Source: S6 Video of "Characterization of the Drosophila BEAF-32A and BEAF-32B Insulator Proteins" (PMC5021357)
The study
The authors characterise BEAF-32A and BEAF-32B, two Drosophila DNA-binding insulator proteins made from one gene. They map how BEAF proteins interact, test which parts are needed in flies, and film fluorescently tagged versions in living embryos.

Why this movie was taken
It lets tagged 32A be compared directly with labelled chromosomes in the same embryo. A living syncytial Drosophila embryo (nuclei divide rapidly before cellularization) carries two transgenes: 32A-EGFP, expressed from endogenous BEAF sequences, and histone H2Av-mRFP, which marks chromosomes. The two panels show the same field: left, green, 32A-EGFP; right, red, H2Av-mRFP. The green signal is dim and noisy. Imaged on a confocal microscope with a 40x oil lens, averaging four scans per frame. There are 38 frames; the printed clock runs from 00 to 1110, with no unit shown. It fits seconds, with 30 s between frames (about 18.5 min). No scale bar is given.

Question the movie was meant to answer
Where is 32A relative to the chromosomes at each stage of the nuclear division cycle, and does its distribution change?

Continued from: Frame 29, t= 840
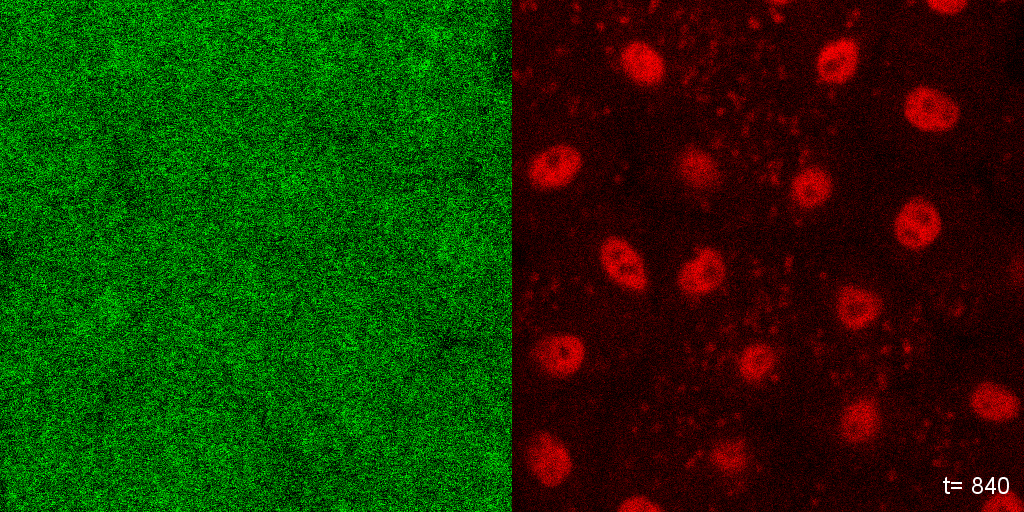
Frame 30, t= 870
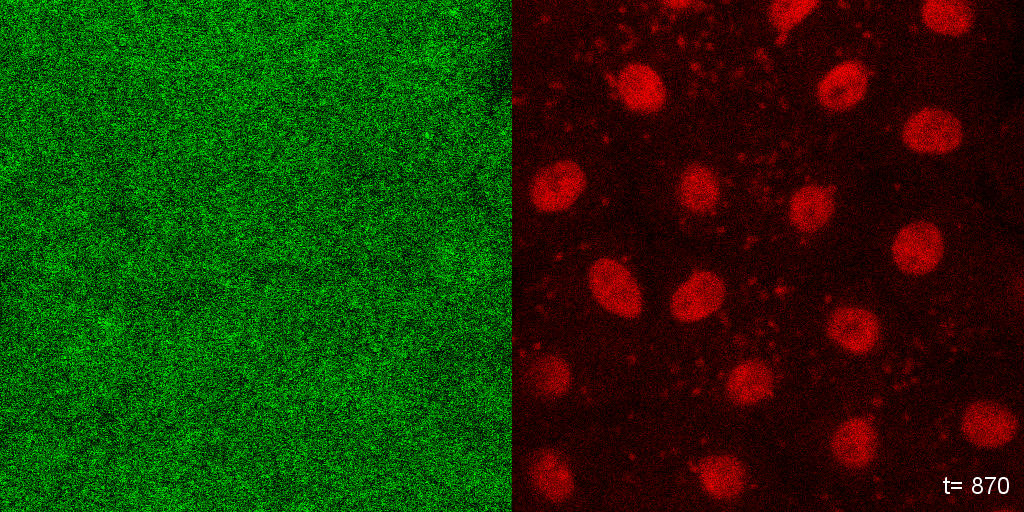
The daughter nuclei move further into interphase as their chromosomes unfold and fill the nuclear space, probably while import through working pores drives the swelling. Most H2Av-poor holes present at 840 have filled in, leaving only a slot or faint central gap in a few nuclei. H2Av dims slightly as the well-focused nuclei widen by roughly 1.1–1.2-fold, consistent with the same histone spreading through more volume. Some nuclei sharpen while others blur, so focus adds to individual differences, but the filling-in is too widespread to be focus alone. The notched nucleus is now almost smooth, supporting incomplete merging of its chromosomes rather than a lasting defect. Small H2Av bumps at several nuclear edges are probably adjoining lipid droplets, though envelope buds are possible.

The collective movement slows to about half a nuclear width.

32A now crosses from slight nuclear excess to slight exclusion. Single nuclei barely stand out, but on average the H2Av areas carry about a tenth less 32A than the cytoplasm around them, in nearly all nuclei. The switch comes about 150 s after an anaphase frame, as in the first cycle, so swelling nuclei again lose their enclosed 32A relative to cytoplasm instead of recruiting more to open chromatin.

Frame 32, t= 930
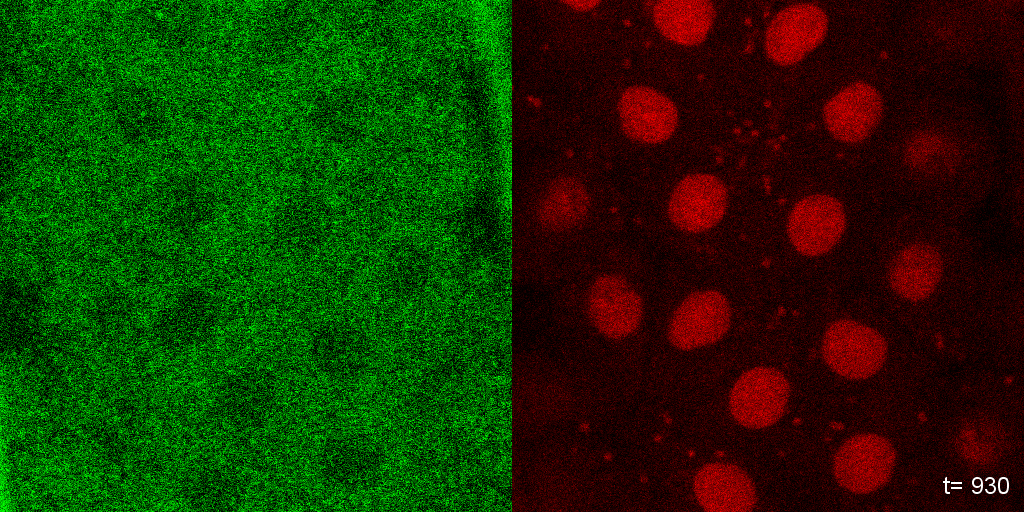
The nuclei settle into interphase as import presumably inflates them and their chromatin spreads through the whole nuclear volume. H2Av loses the last slots and gaps by 900 and becomes nearly even, while elongated nuclei round up. Well-focused nuclei widen by roughly 1.2–1.3-fold, mostly in the first 30 s, then more slowly. The collective movement has also nearly stopped, as expected if post-mitotic cortical flow is dying away.

32A exclusion deepens steadily. Its signal over the nuclei falls to about 0.8 of the surrounding cytoplasm at 900, where voids are still faint, and about 0.7 by 930, when dark areas match most in-focus nuclei. Clear voids come about 3–3.5 min after anaphase, similar to the first cycle, so exclusion recurs on schedule and 32A still does not accumulate on open chromatin.

Nuclei near the field margins blur, H2Av puncta thin out and bright 32A-channel edges appear together. The focal plane has probably moved toward the embryo surface, which may exaggerate nuclear growth and alter void contrast, but cannot easily explain voids matching individual nuclei.

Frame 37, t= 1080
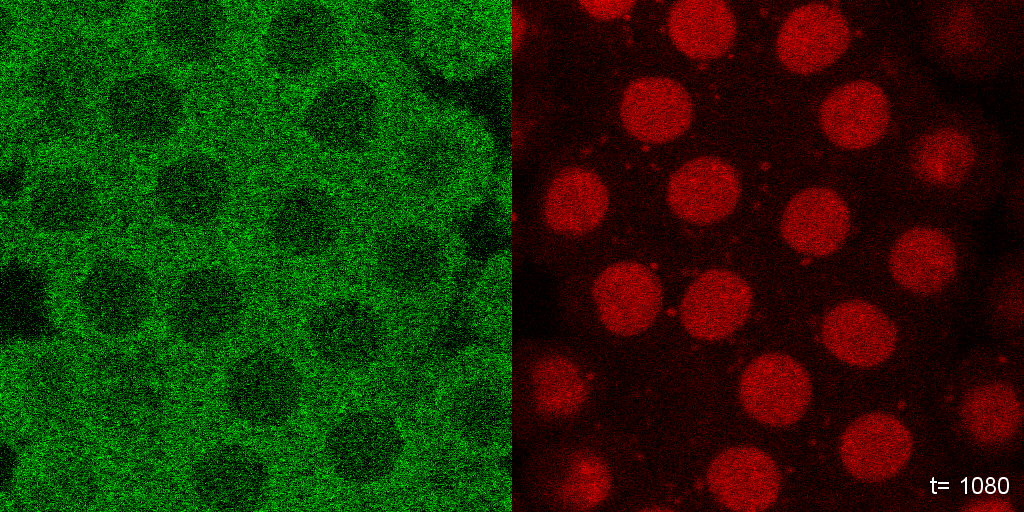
The nuclei continue through interphase, still inflating as import presumably brings in protein and water. In-focus nuclei widen about 1.2-fold, fastest until about 990 and then slowing, as in the first cycle. H2Av stays mostly even with no strands, so general condensation has not visibly begun. That fits the first cycle, where it appeared 7–8 min after anaphase, against roughly 6 min now. A brighter H2Av focus does appear in one marginal nucleus by about 1020 and in another by 1080, resembling the foci seen late in the first interphase.

32A becomes clearly excluded from nearly every in-focus nucleus, with voids matching the H2Av discs and deepening most by 990. Two cycles thus show the same pattern: interphase 32A is mainly cytoplasmic. The voids remain lighter than the near-black gaps at the field margins, so a weak nuclear pool is possible, though blur could supply it.

Those gaps separate rounded cytoplasmic domes around marginal nuclei, clearest from 1020. They are probably cortical buds, which actin caps are known to shape, seen where the embryo curves away. Their yolk-poor cytoplasm carries strong signal, further weakening the autofluorescence caution.

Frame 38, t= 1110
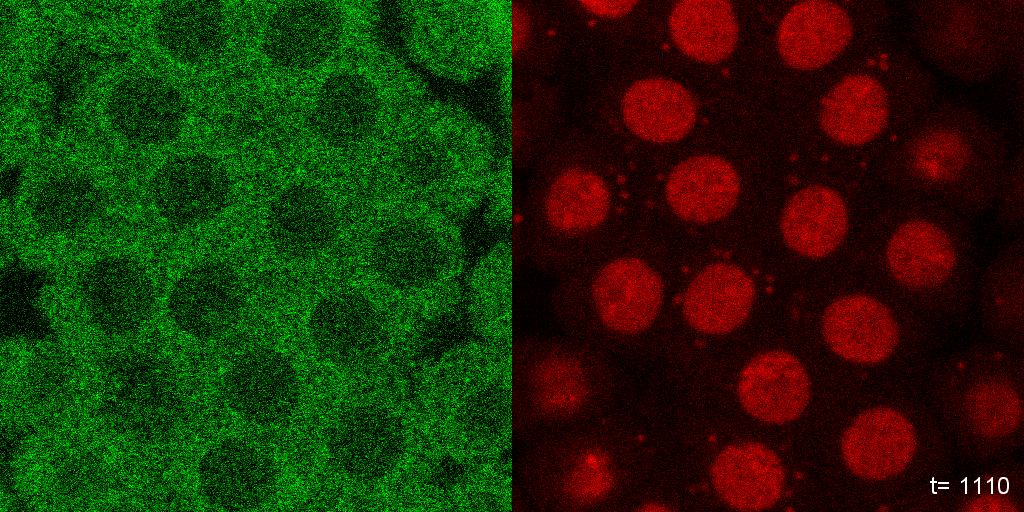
The nuclei stay in interphase and have nearly stopped growing, but their chromatin is becoming slightly uneven, perhaps the first step toward another mitosis. Most in-focus H2Av discs keep their size, while several gain faint brighter patches, and a few nuclei, mainly near the field margins, show a distinct focus. There are no strands yet. Similar foci preceded visible condensation in the first cycle, so they could again be apical pericentromeric heterochromatin or early-condensing chromatin. However, marginal nuclei blur and the gaps between cortical domes widen, so the focal plane has probably risen, which could reveal apical foci without any change in the chromatin.

32A remains excluded, with no enrichment at those foci, so the envelope still appears closed to it. The movie thus ends with one pattern seen twice: interphase 32A is mainly cytoplasmic, and mitotic 32A mostly fills the spindle region. The spots that sat on metaphase plates and then led the anaphase chromatids point to a small fraction held near centromeres, and newborn nuclei briefly carried a little extra 32A. Weak binding elsewhere, in mitosis or interphase, could still hide in the noise.

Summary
In this syncytial embryo, nuclei share one cytoplasm, so mitotic regulators drive them nearly synchronously through division. Times below assume the clock is in seconds. H2Av shows anaphase at 00, telophase by 60 and decondensing daughters by 120. These nuclei swell through interphase to about 390, condense at 420–510, align by 570 and divide again at 690–780. Their daughters swell until 1110, when early unevenness may herald another mitosis. Anaphase to anaphase takes about 12 min, and nuclei become more crowded after division.

32A-EGFP follows a different cycle. It fills spindle regions in mitosis and narrows to a streak in telophase, when newborn nuclei also hold a little extra (90, 780–840). As nuclei swell, 32A falls below cytoplasm by 150 and 870, giving clear voids by 180 and 930. The voids start to fill by 480 and are gone by 510, probably because the envelope becomes permeable, and 32A reaches about 1.5 times cytoplasm in spindle regions by 540. Compartment boundaries thus seem to govern most visible 32A more than chromatin state does, while a few bright spots move like chromosomal sites.

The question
The movie answers this largely. The bulk distribution clearly changes: 32A is mainly cytoplasmic in interphase (180–480, 930–1110), fills the spindle region from prometaphase through anaphase (00, 540–750), and lies between and over separating daughters in telophase (60, 780). It passes through near-uniformity early in interphase (120, between 840 and 870) and at envelope opening (510). The repeat after the second division supports the pattern.

A small chromosome-bound fraction is likely. Spots lie on metaphase plates, midway between the poles (540–660), then at the leading edges of chromatids (00–60, 720–780), as sites near centromeres would. 32A is also modestly higher over anaphase chromatids than at the midzone, but geometry or weak retention could give that. Widespread binding along arms, or in interphase nuclei, is neither shown nor excluded by this noisy signal.

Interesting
First, the 32A spots seem to ride the chromosomes. In a companion movie of 32A-EGFP alone, spots sit mid-spindle in metaphase and separate to opposite ends at anaphase, which centrosomes do not do. I am fairly confident they are chromosomal, but not which sequences they mark. Co-imaging with the centromere protein CID, DNA FISH for candidate repeats and a DNA-binding mutant would decide.

Second, 32A exceeds cytoplasmic levels in spindle regions by 540, which simple envelope leakage does not explain. Weak retention is possible, as is exclusion of yolk and organelles; other nuclear proteins and free tubulin also concentrate there (PMC6261614). I am confident of the enrichment, not the cause. Inert EGFP of matched size and FRAP would separate these.

Third, newborn nuclei in both cycles start with about 1.2–1.3 times cytoplasmic 32A (90, 810) and lose it within about a minute as they swell. This could be a bound mitotic remnant or protein trapped by the closing envelope. I am confident of the pattern, not its origin. Photoconverting 32A on anaphase chromatin would test it.

Fourth, nuclear voids are shallower at 1110 than at 390 (about 0.59 against 0.44 of surrounding signal), though both fall about 390 s after an anaphase frame. Nuclear 32A might be rising as development proceeds. Confidence is low, because the later nuclei are somewhat smaller and the focal plane probably differs. Calibrated z-stacks through cycle 14, with nuclear export blocked, would test this.

